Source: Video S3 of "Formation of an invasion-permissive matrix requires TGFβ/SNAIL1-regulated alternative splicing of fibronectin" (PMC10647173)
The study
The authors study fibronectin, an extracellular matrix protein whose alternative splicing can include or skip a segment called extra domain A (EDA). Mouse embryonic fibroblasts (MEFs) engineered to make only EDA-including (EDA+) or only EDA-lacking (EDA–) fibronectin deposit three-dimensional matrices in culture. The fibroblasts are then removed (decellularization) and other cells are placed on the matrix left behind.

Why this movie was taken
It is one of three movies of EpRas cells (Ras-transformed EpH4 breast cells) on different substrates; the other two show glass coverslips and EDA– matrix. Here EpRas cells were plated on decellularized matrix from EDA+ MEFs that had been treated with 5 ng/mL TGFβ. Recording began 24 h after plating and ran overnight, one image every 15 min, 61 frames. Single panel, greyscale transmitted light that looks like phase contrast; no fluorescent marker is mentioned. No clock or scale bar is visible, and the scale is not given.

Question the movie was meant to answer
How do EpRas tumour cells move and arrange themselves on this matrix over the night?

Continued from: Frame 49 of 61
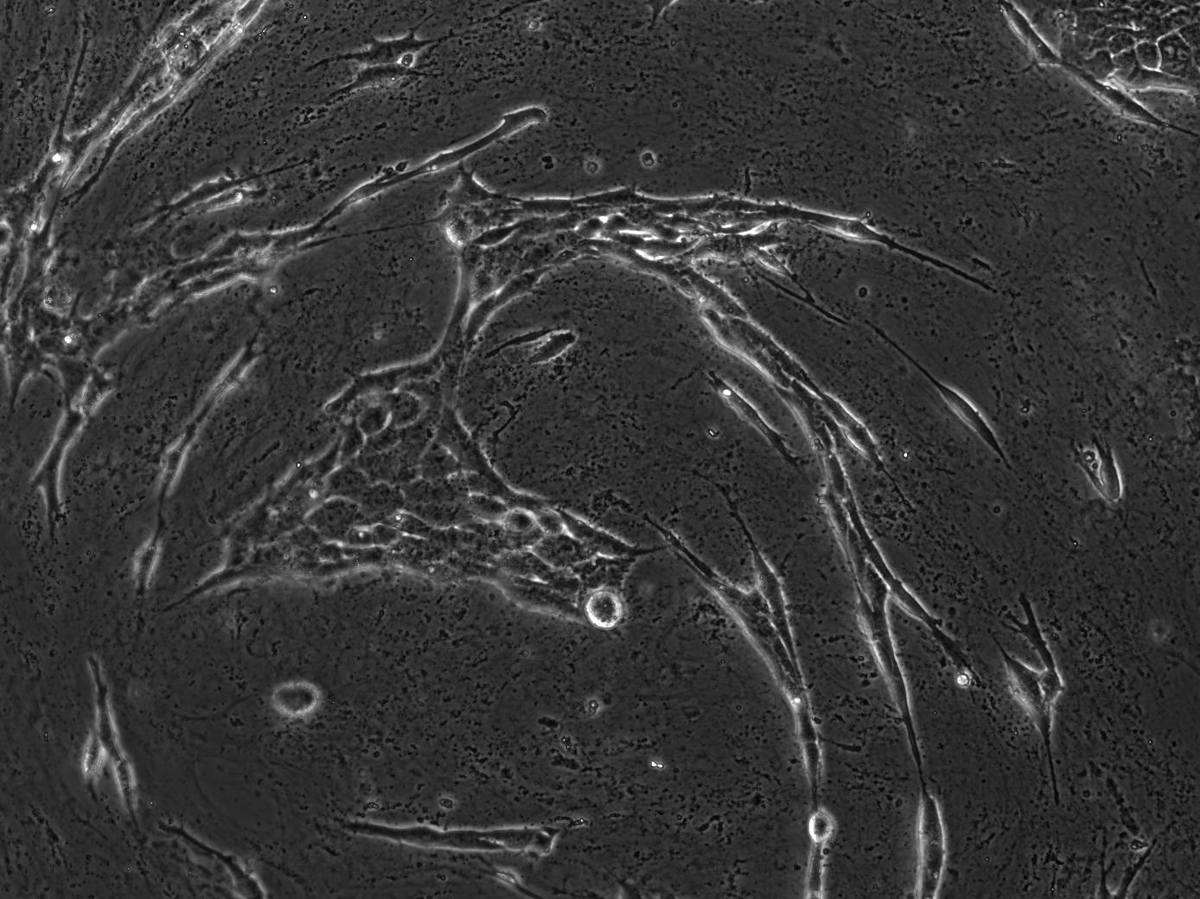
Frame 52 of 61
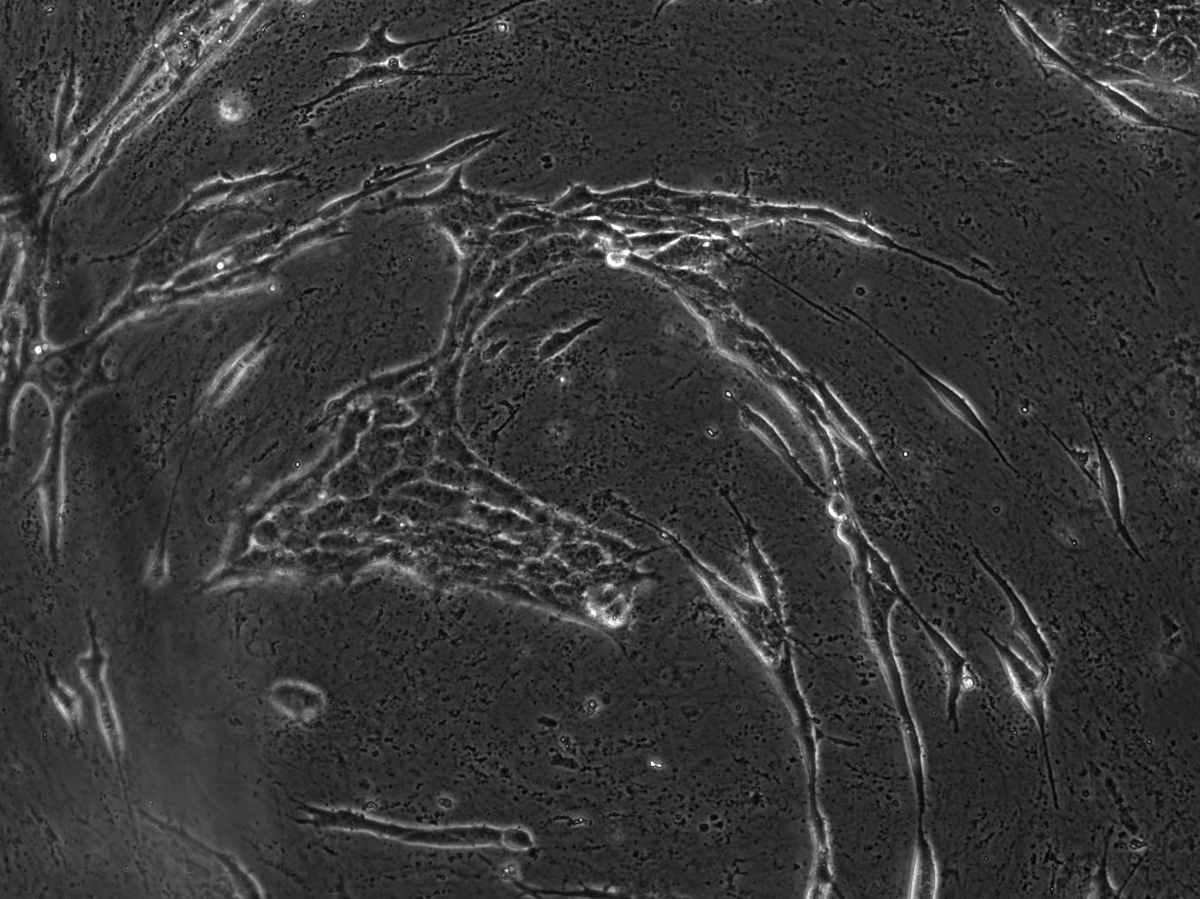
The EpRas cells are repairing one broken link while another gives way. The island's left corner extends a pointed process toward the left arm, whose blunt upper tip draws back and slims; by 45 minutes their processes seem to meet, though overlap is possible. The parting I described was therefore probably temporary, with the shared matrix axis likely guiding both sides back. Left of the sheet, the file comes apart: its upper cell pulls up its rear within 15 minutes, leaving a fine thread toward the small lower cell.

Both expected divisions are confirmed. The spheres at the sheet's corner and in the lower bundle become doublets within 15 minutes, and their products begin to flatten in place. An inner-strand cell goes from sphere to doublet equally fast. Of the two bodies inside the arc, the lower extends until it apparently touches that strand, while the upper leaves a small rounded fragment behind and moves off as a short spindle.

The outermost right cell respreads into a slim spindle without visibly dividing, fitting delayed tail retraction. Cells in the left sheet become more elongated along its lower edge, perhaps aligned by tension.

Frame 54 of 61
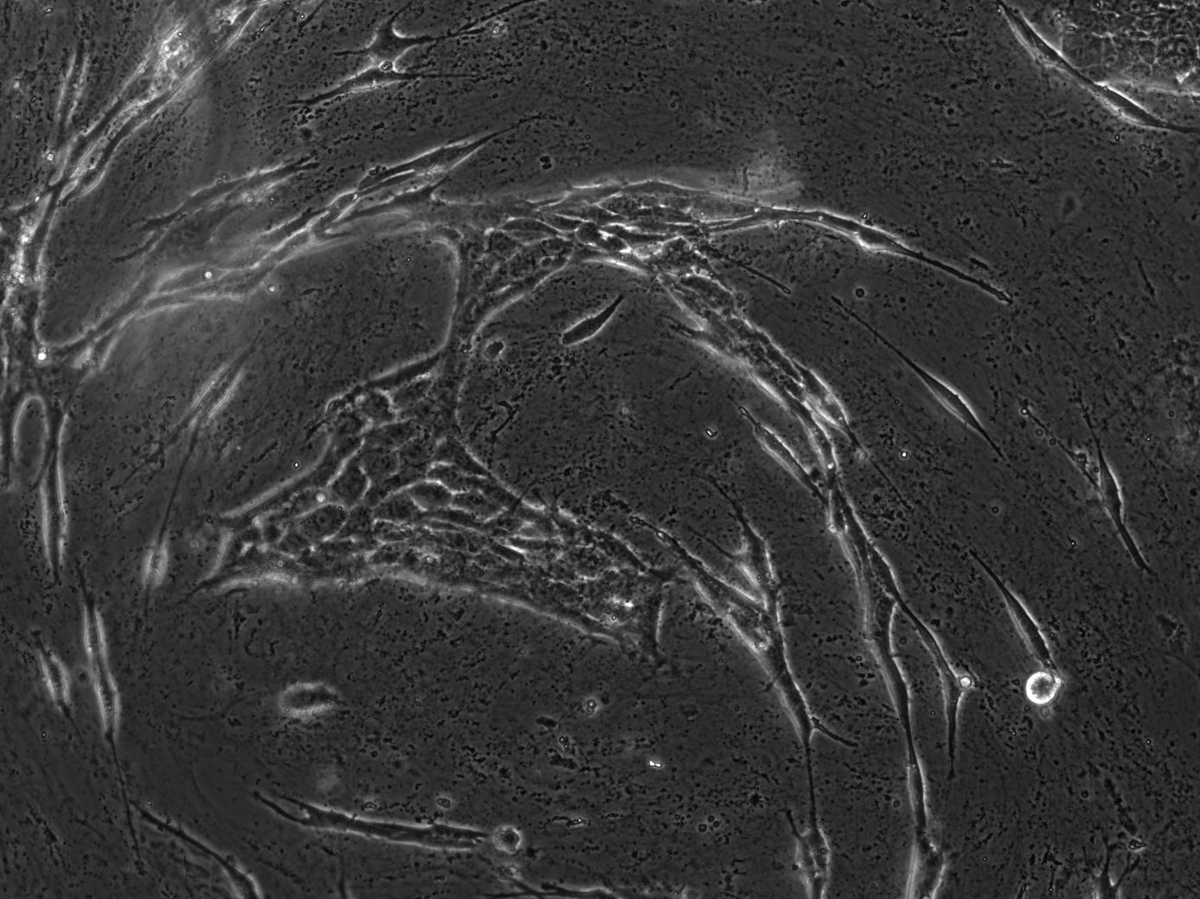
The EpRas cells restore the island-to-left-arm link, turning a tentative contact into a continuous cord. The bridging process thickens within 15 minutes and by 30 minutes continues into one smooth, concave border down to the sheet's neck. This supports my reading of a temporary parting and suggests tension is shared across the join, although drifting debris blurs the arm. The sheet's tip likewise runs more continuously into the lower bundle. Elsewhere a link is lost: the island's long process toward the outer spindle shortens, leaving a clear gap.

In the small far-right group, one cell rounds within 15 minutes at the end of a thread-bearing spindle and stays spherical for another 15, probably in mitosis. The inner strand's doublet flattens back in line, and the sheet's corner products spread beneath a newly drawn-out tip.

Direction also remains reversible: left of the sheet, the upper cell slides back down its axis, while the short spindle inside the arc advances steadily toward the inner strand.

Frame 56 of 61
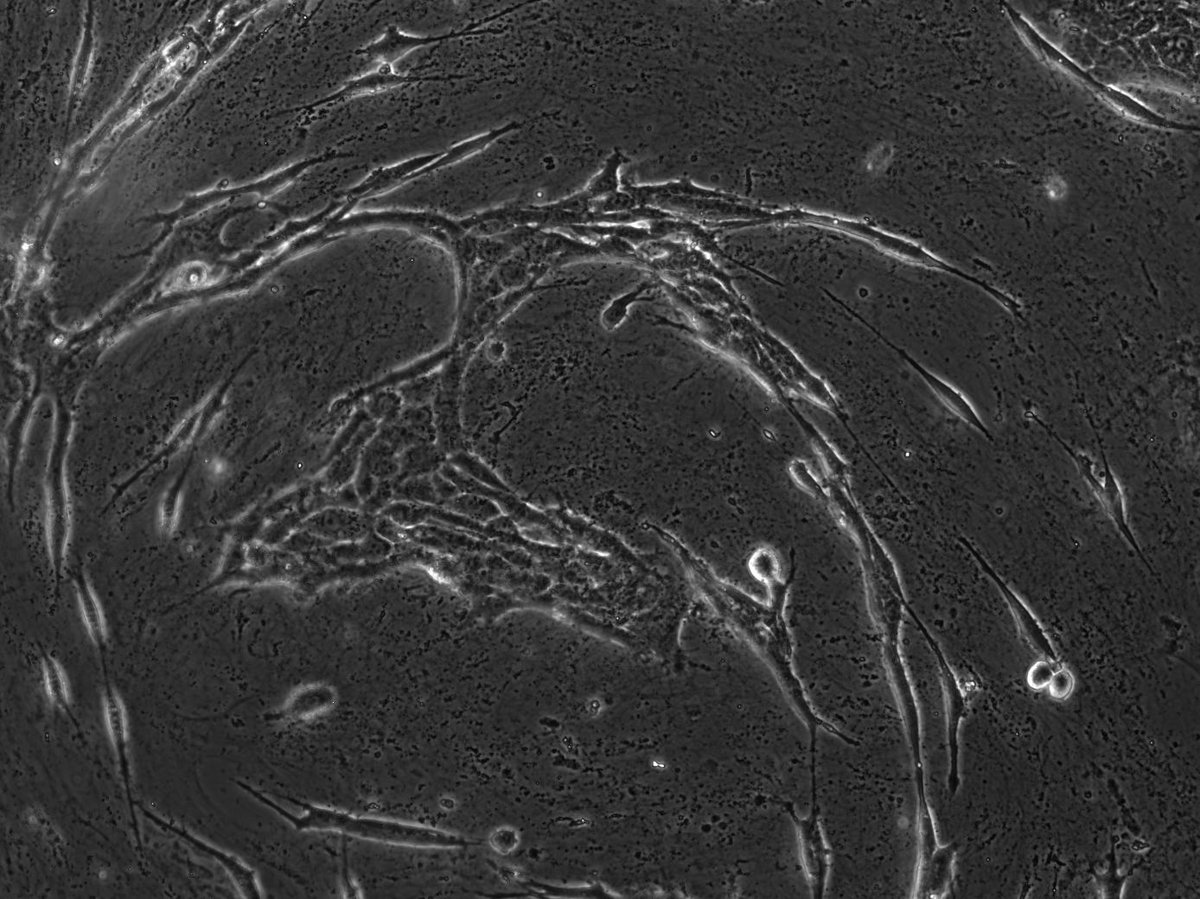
The EpRas cells finish one division while others near it change shape to rejoin strands. The far-right sphere becomes a doublet between the last two frames, confirming mitosis about 45 minutes after it was first seen round. In the lower bundle, a branched cell draws up into a bright, lobed body within 15 minutes while still attached, perhaps also entering division.

Beside the inner strand, a spindle pulls its upper end back just as fast and bunches against its neighbours. The cell inside the arc becomes tadpole-shaped, its rear rounding behind a thin process reaching the strand's edge; adhesion there is unproven.

With the debris gone, the left arm proves to be one smooth, continuous cord to the island, supporting the repair, and a cell within it rounds. The sheet's lower edge indents into scallops, probably as contraction pulls between remaining anchors. Left of it, the small lower cell reverses and climbs its axis. At the far left, one long profile resolves into two bodies, consistent with the overlapping spindles sliding apart again.

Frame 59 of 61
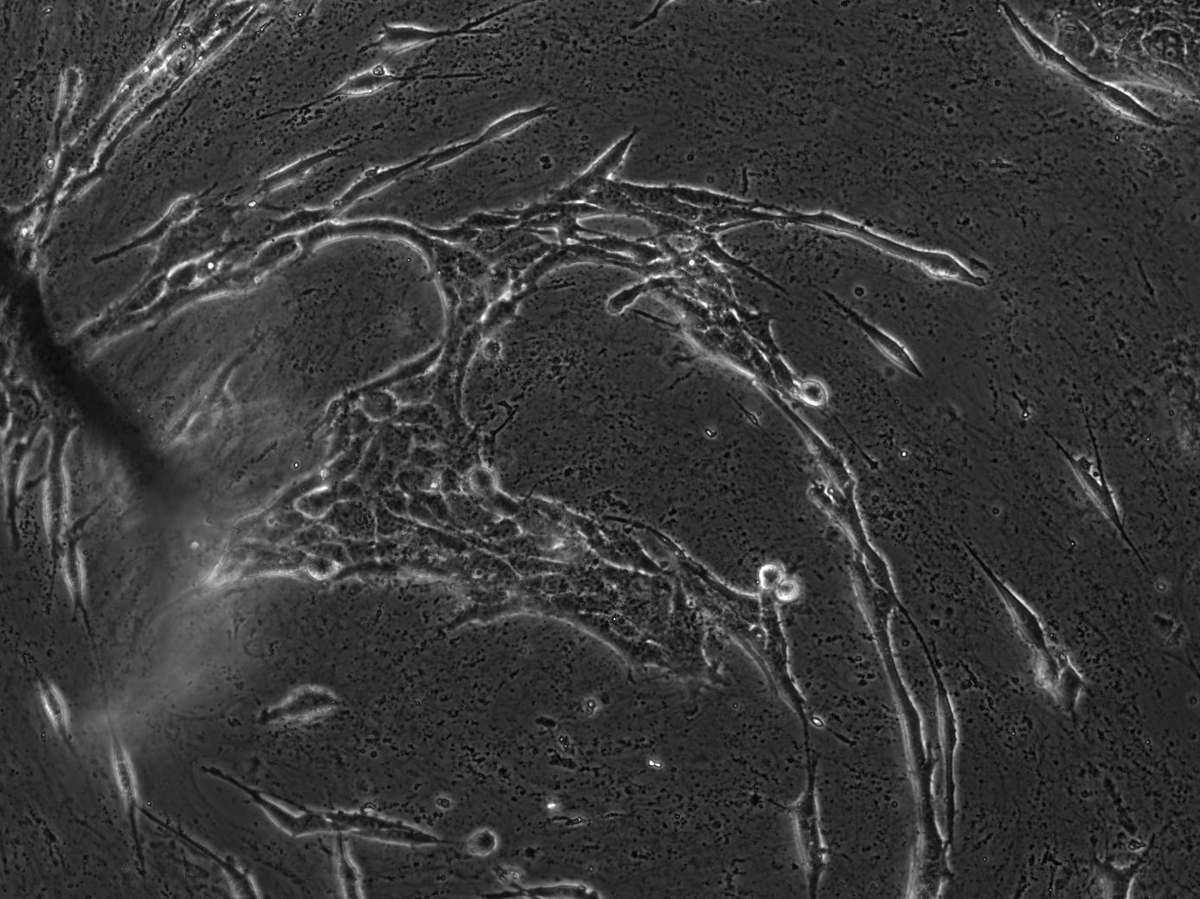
The EpRas cells complete another division while the sheet and lower bundle join into a more continuous collective. The bundle's lobed body tightens into a sphere, stays round for about 30 minutes and is a doublet by 45, confirming the mitosis I suspected. The far-right daughters flatten within 30 minutes and respread at the spindle's tip. The left arm's round cell looks lobed within 15 minutes and then sinks back, consistent with division in place, and a cell at the edge of the inner strand rounds, perhaps next to divide.

The sheet's scalloped lower edge redraws into two broad arcs meeting at a pointed process, and its corner extends until the gap to the bundle closes, consistent with tension redistributed across new contacts. The tadpole cell lies down along the inner strand's edge with its blunt rear still protruding, favouring rejoining.

The isolated outer spindle, almost stationary before, draws up its rear and climbs about one body length toward the upper island, so single cells still follow the arc. Remodelling continues elsewhere: a small opening appears in the upper island, and its right-hand cord draws in its outer end. Left of the sheet, the small climbing cell overlaps its former file-mate before debris obscures both.

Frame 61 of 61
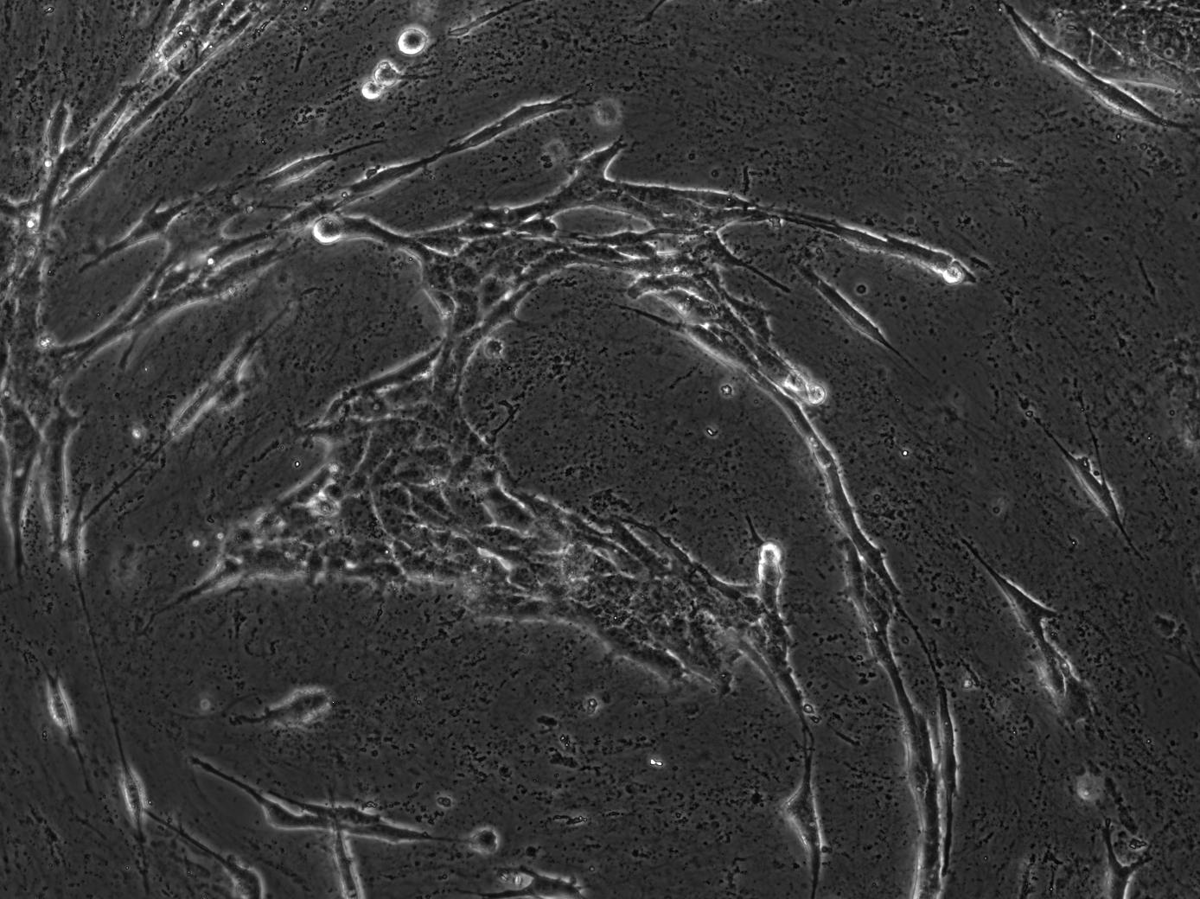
The EpRas cells end the night still dividing while holding the branched, curved network they have kept remodelling. Above the arc, two neighbouring spindles round within 15 minutes; by 30 minutes one is a sphere and the other a lobed chain, probably dividing. Such close timing could reflect sister cells, though I cannot trace their lineage. The lower bundle's daughters draw into line with their strand, and the round inner-strand cell becomes lobed along its own. A cell on the left arm rounds in the last frame. A sphere at the sheet's left edge appears and flattens within 30 minutes among small bright bodies, leaving division or damage unresolved.

With the debris gone, the two former file-mates lie side by side, and a long thread runs to the far-left cells. The tadpole cell's blunt end is now hard to separate from the inner strand, and the isolated outer spindle keeps climbing its axis toward the upper island. Across the movie, the cells favour tensioned cords and sheets with changing membership over wholesale dispersal; testing EDA's role needs the companion movies.

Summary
EpRas cells probably use integrin adhesions to grip the fibroblast-made matrix, whose aligned fibres seem to supply an axis for protrusion and contraction. Cell–cell contacts then bind these cells into sheets and cords.

At 0 h (24 h after plating), cohesive islands coexist with spindles arranged in arcs. By 1.25 h spindles slide both ways along these arcs, and by 2.5 h the outer cluster's leading cell has crossed to the upper island. By 3–5 h the left islands have merged into one sheet, and the upper island and its neighbours have grown together. From 5.75 h it draws into smooth-edged cords, which suggests tension.

Cells keep leaving, reversing and joining: one frees itself from the inner strand by 9 h and separates into two bodies by 11.5 h without visible rounding. The upper island's link to the left arm thins almost to nothing by 12 h and is restored by 13.25 h. The sheet joins the lower bundle around 14.5 h. Throughout, cells round, become doublets and respread, usually without breaking their strand, and the cells come to cover nearly twice the initial area (about 14% to 26% of the field).

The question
The movie answers this largely. On this matrix, EpRas cells move mostly back and forth along curved, shared axes and arrange themselves into a branched network of cords and sheets. Single cells persist, but the population does not disperse. Frames 1–6 show the bidirectional sliding, 6–16 a cell's transfer between collectives, 21–37 the growth of cords, 49–54 loss and repair of a link, and 56–61 a lone spindle climbing about 1.5 body lengths in 75 minutes.

Cell axes follow the faint substrate texture: the median difference is about 21°, against 42° when positions are shuffled. This supports contact guidance, as on aligned fibronectin lines [PMC6481732], but cells could also have aligned the fibres. In the companion movies, cells on glass stay in compact, rounded islands, whereas cells on EDA– matrix also form elongated, aligned files and sheets. Elongation and alignment are therefore not unique to EDA+ matrix. Any EDA effect on speed or persistence needs tracking in replicate fields, and the TGFβ treatment needs an untreated matrix.

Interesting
1. Daughters often respread along the mother's axis (frames 18–21, 27–30, 44–46), though some doublets, such as the far-right one at frame 56, lie oblique to it. Retraction fibres can orient division [PMC4910015], but other work finds spindle movements that ignore them [PMC7521479]; matrix alignment during respreading is an alternative. The pattern was not counted. Label chromatin and membranes, measure division angles, and compare aligned with isotropic matrices or cut the retraction fibres by laser.

2. Cords persist while their members change, and a nearly lost link re-forms (frames 6–16, 37–54). Cells may follow a lasting matrix track while their junctions turn over. Exchange is clear; junction formation is uncertain because overlap looks similar. Track mosaic-labelled cells with an E-cadherin or N-cadherin reporter, image fibronectin, and block cadherins. EpRas cells express raised N-cadherin even without TGFβ [PMC5430828], so either cadherin could hold the cords.

3. Packed sheet cells and spindles coexist to the end (frames 1, 49, 61), while sheet borders become smooth and concave. This could mean a partial epithelial–mesenchymal state with collective tension. The shapes are certain; the state and the forces are guesses. Stain E-cadherin and vimentin, use laser ablation to test recoil, and inhibit ROCK or TGFβ receptors.

